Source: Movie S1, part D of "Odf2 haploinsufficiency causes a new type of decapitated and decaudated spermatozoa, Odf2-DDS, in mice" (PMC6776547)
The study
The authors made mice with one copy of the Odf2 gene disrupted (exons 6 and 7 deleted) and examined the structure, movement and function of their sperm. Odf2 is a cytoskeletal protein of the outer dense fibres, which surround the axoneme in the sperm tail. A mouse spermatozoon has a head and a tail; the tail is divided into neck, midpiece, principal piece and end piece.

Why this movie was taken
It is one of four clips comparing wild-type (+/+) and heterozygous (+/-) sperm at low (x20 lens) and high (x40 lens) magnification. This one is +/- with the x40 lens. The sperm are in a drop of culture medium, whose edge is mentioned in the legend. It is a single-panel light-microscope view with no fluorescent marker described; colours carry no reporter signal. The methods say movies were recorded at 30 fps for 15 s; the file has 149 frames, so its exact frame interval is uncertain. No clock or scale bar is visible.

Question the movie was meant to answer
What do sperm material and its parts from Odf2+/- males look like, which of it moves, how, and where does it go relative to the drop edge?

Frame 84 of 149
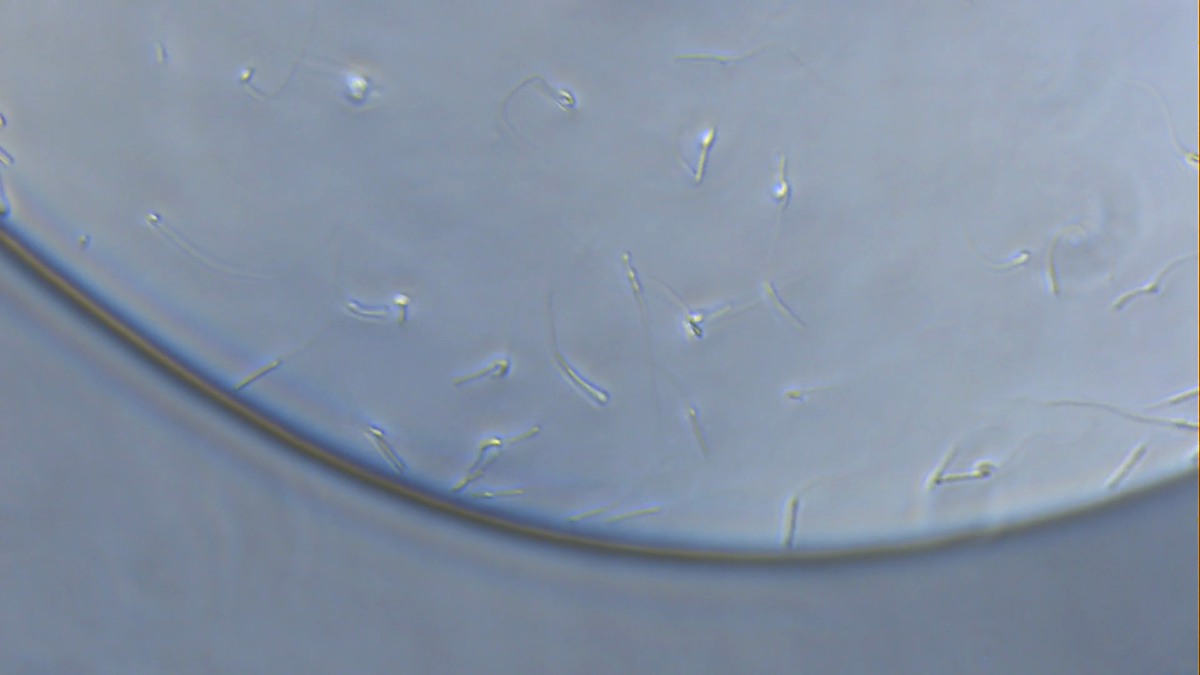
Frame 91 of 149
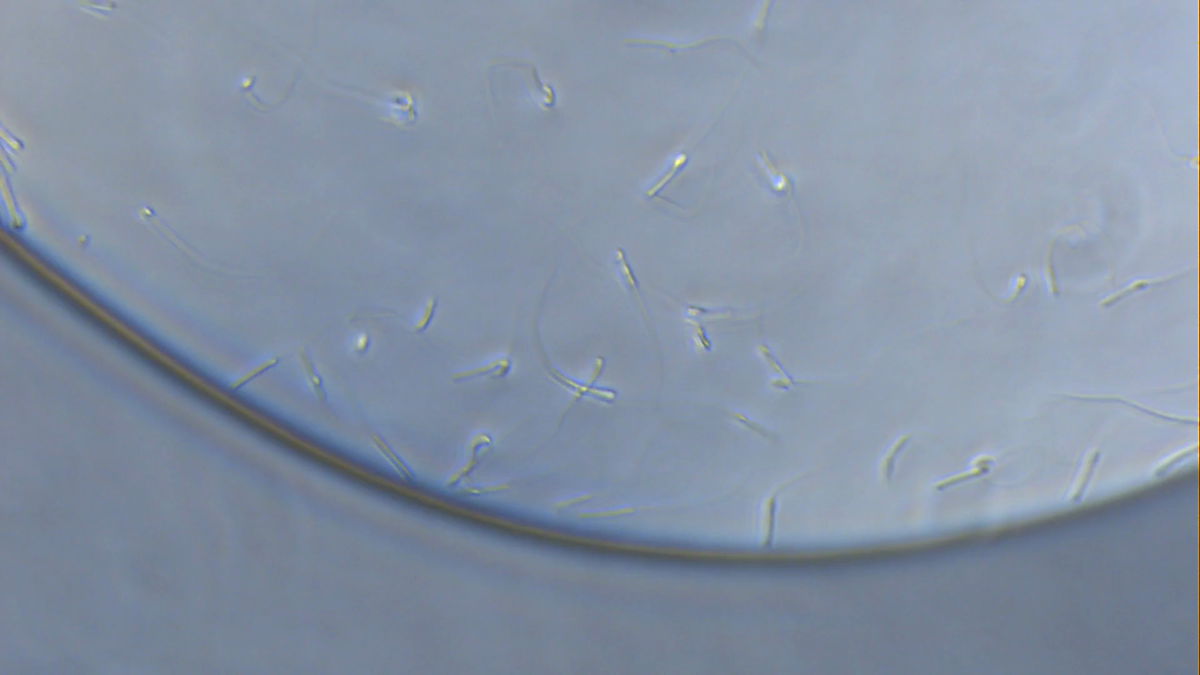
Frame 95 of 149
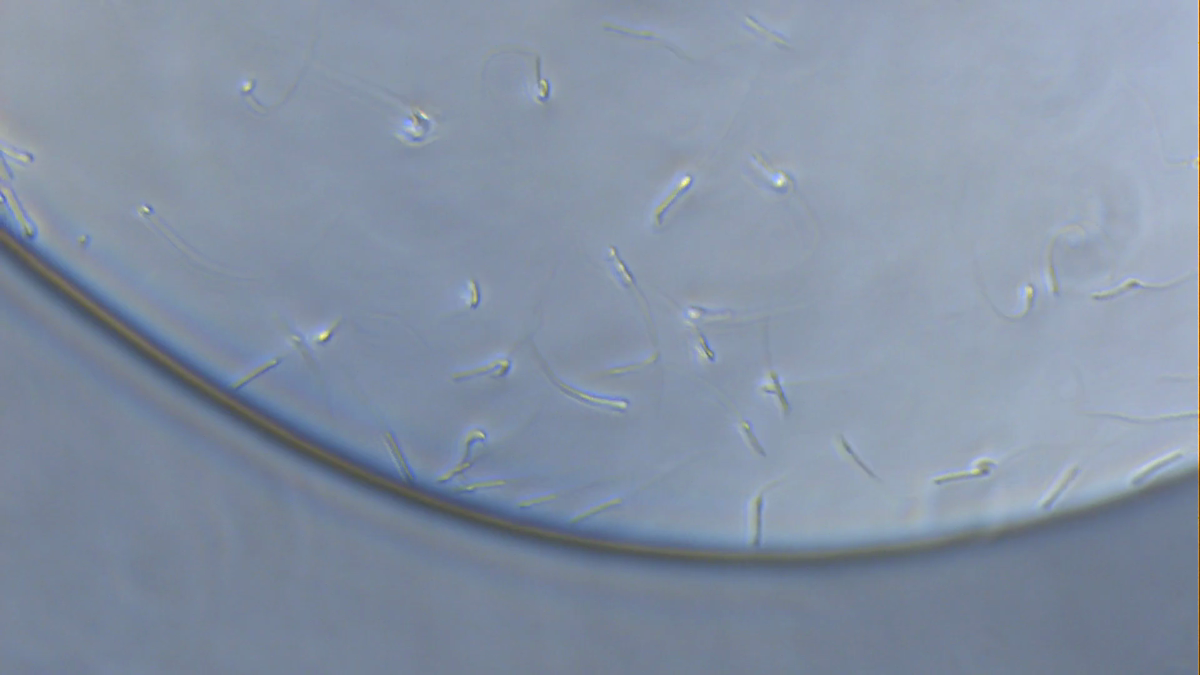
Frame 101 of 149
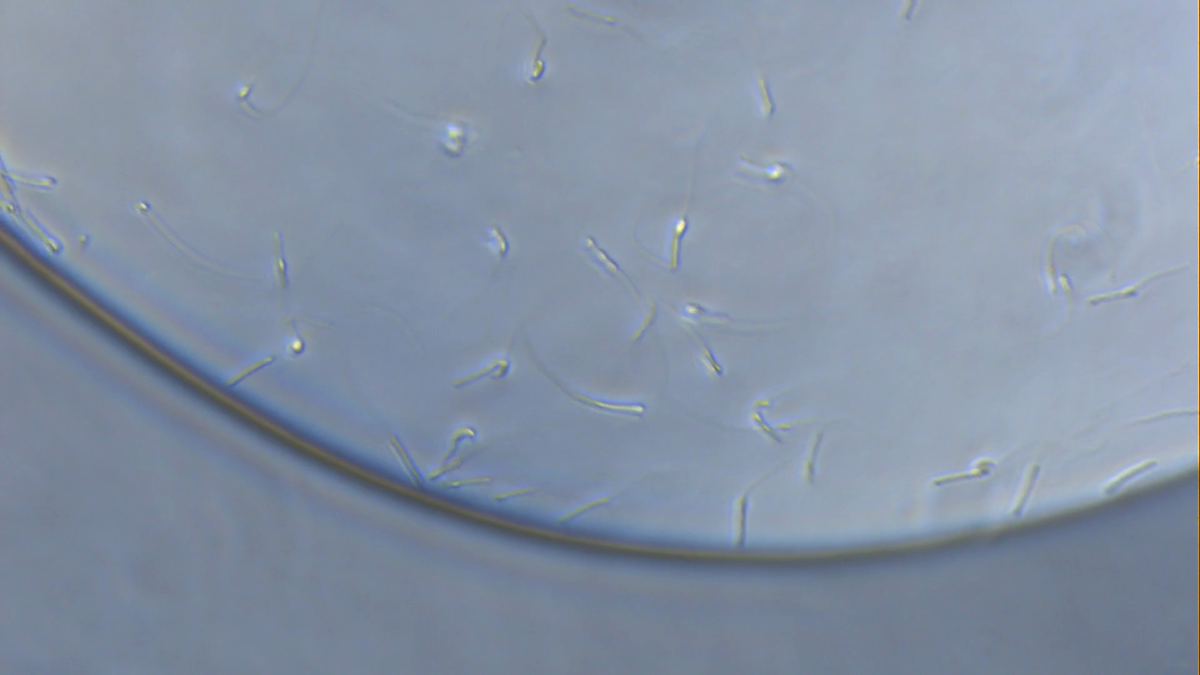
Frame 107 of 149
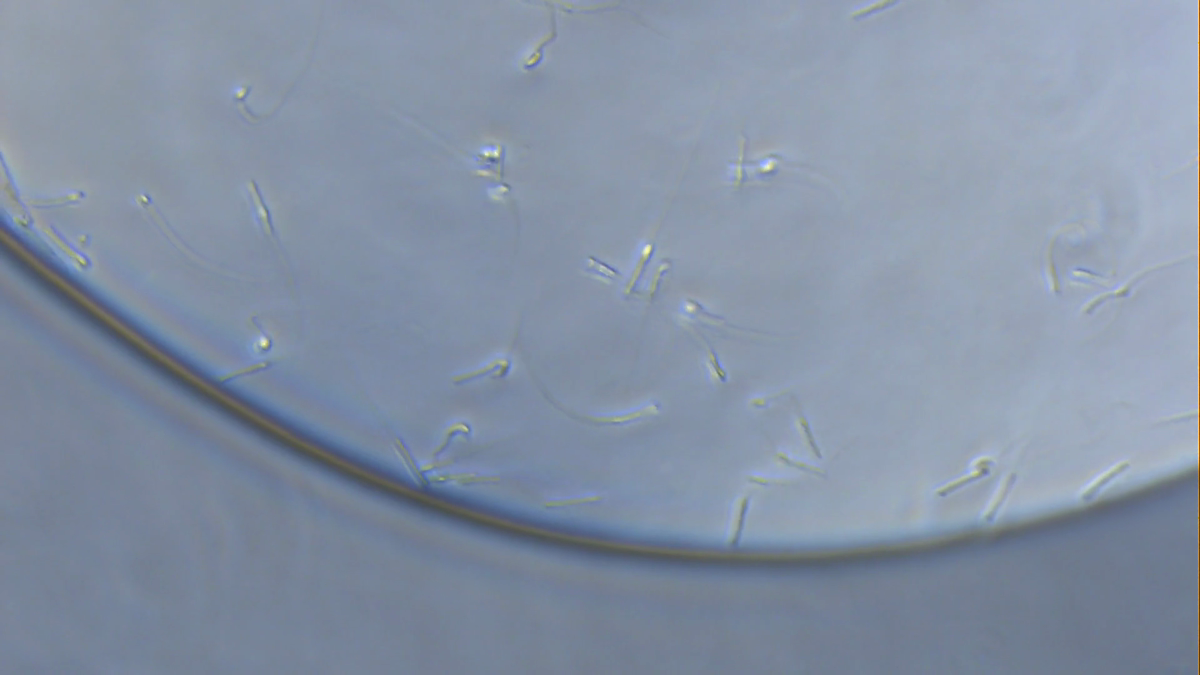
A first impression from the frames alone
One rod seems to carry a thin filament at each end: a straight one from the knob and a recurved one from the leading free end. Seen in frames: a faint straight line leaves the knob (frames 101-106, and again 132-140). A second faint line leaves the opposite, leading end and bends back, short and angled at frames 89-94 and 110-116, a wide loop at 125-144. It stays with this cell as it moves, so a neighbour's tail is unlikely. Established: a normal tail has one tapering principal piece, and in damaged mammalian flagella doublets with their dense fibres can slide out and form loops. Inference: one filament may be the principal piece and the other a bundle of fibres or doublets extruded from a broken end or fold. That would be a visible product of lost tail cohesion in Odf2+/- sperm. Alternatively, a single principal piece is recurved and the straight line belongs to another cell or to debris. Notes 10, 15 and 16 follow the looped line but not both lines together.

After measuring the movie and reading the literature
Moving sperm fragment with threads at both ends
In one moving sperm fragment from a mouse with one disrupted Odf2 copy, a straight thread is seen at the knobbed rear and a bent-back thread at the leading end; the paper's static images already show internal tail fibres slipping out of broken tails, but a single tail folded back on itself is almost as likely.

The decisive tests cannot be run here: the cell carries no label, one focal plane cannot show whether its two lines join, and no wild-type clip is sparse enough to compare. What follows rests on 1 cell in 1 of 4 clips.

Most sperm from these Odf2+/- males break between neck and midpiece, leaving immotile heads with necks and motile neckless tails. The first reader noticed one rod with a thread at each end, and the pixels show it. A recurved filament leaves the leading, knobless end from about frame 58 and changes side as the cell advances; a straight faint filament leaves the knob behind, seen at 88-94, 96-107 and 130-142. Both travel with the rod. The straight one runs roughly 75-115 px in 88-91, about two lengths of the 44-47 px rod. Measurement backs it only weakly: 40 of 41 frames beat the 95th percentile of cell-free places, but only 6 of 41 beat the maximum, and a simpler search was weak in many earlier frames.

Identity is inferred. The paper shows that separated tails carry, at the broken top, a mitochondria-rich barrel and a fine rod positive for tubulin and Odf2, resolved as dense fibre with doublets and drawn in Fig. 7. If the knob is the barrel, the straight line is that rod and the recurved line is the principal piece bent at the annulus. The line stays at the knob while the loop changes side, as an anchored strand would. But it looks longer than the rod traced in Fig. 5Eb.

A single folded tail is almost as likely. Fig. 3H shows an Odf2+/- sperm with a folded midpiece whose tail runs straight on past the head, and in 103 and 131 a faint arc seems to sweep from loop to line. Against it, in 132-142 the loop runs parallel to the line, 45-55 px aside, while the line still reaches the knob. I put extrusion at 42%, folding 40%, a stuck strand 13%, optics 5%.

Extruded dense fibres with doublets are also known in demembranated bull sperm, and bent tails in Odf2 gene-trap chimaeras. The observation is real; its leading reading is a defect the authors already reported in static images. What is left as new is a view of one moving, unlabelled cell, with the mechanism untested.

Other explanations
1. One folded tail, about 40%: the principal piece leaves the leading end, bends back past the knob (head, neck remnant or droplet) and its distal part is the straight line. FOR: Fig. 3H +/- cell 8, a head with folded midpiece and a tail running straight on past the head; arcs toward the line in 103 and 131; a fold-first mover would trail its tail. AGAINST: the line reaches the knob while the loop runs parallel well to one side (132-142), which needs a second turn or a tail stuck to the knob.
2. Another cell's tail or a strand stuck to the knob, about 13%. FOR: crossing tails are common here. AGAINST: seen at the same knob, with gaps, from 88 to 142 while neighbours cross and leave.
3. Optical doubling or compression, about 5%. FOR: defocused rods and lines look double (70, 97). AGAINST: it would not put differently shaped filaments on opposite ends.

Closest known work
Nearest: PMC6776547 (source, opened): same mice, tubulin/Odf2-positive rods projecting from separated tails, in static images. Left as new: only the view of one moving cell with a filament at each end.
PMC4749303 (passages opened): demembranated bull sperm in ATP extrude doublets with dense fibres that loop at the midpiece; same kind of extrusion, but detergent-treated and looping.
PMC2894780 (passages opened): Odf2 gene-trap chimaeras, over 50% bent tails, missing dense fibres and doublets, abnormal motility; relevant to the bend; no extruded strand in the passages returned.
PMC7827751, PMC10453820, PMC9941515 (search entries only, checks, not opened): mouse tail-structure and annulus defects; leads for the folded-tail rival.

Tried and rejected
Fixed-ray search: weak contrast in many of frames 88-110 and axis errors. First tracing script crashed. Replacement: only the straight-line contrast is used; reach and loop contrast were contaminated by the rod and passing cells. Rod-aligned averages suffered from axis error and did not decide continuity. Automatic rod length failed in six of 11 frames. Head size in the x20 clip was measured, but blobs include clusters, so no micrometre scale is claimed for the movie. Second knobbed cell not counted as a repeat. My first version put the straight line at over twice the rod and the loop 40-45 px away; re-reading the a check panels gives about 75-115 px and 45-55 px.

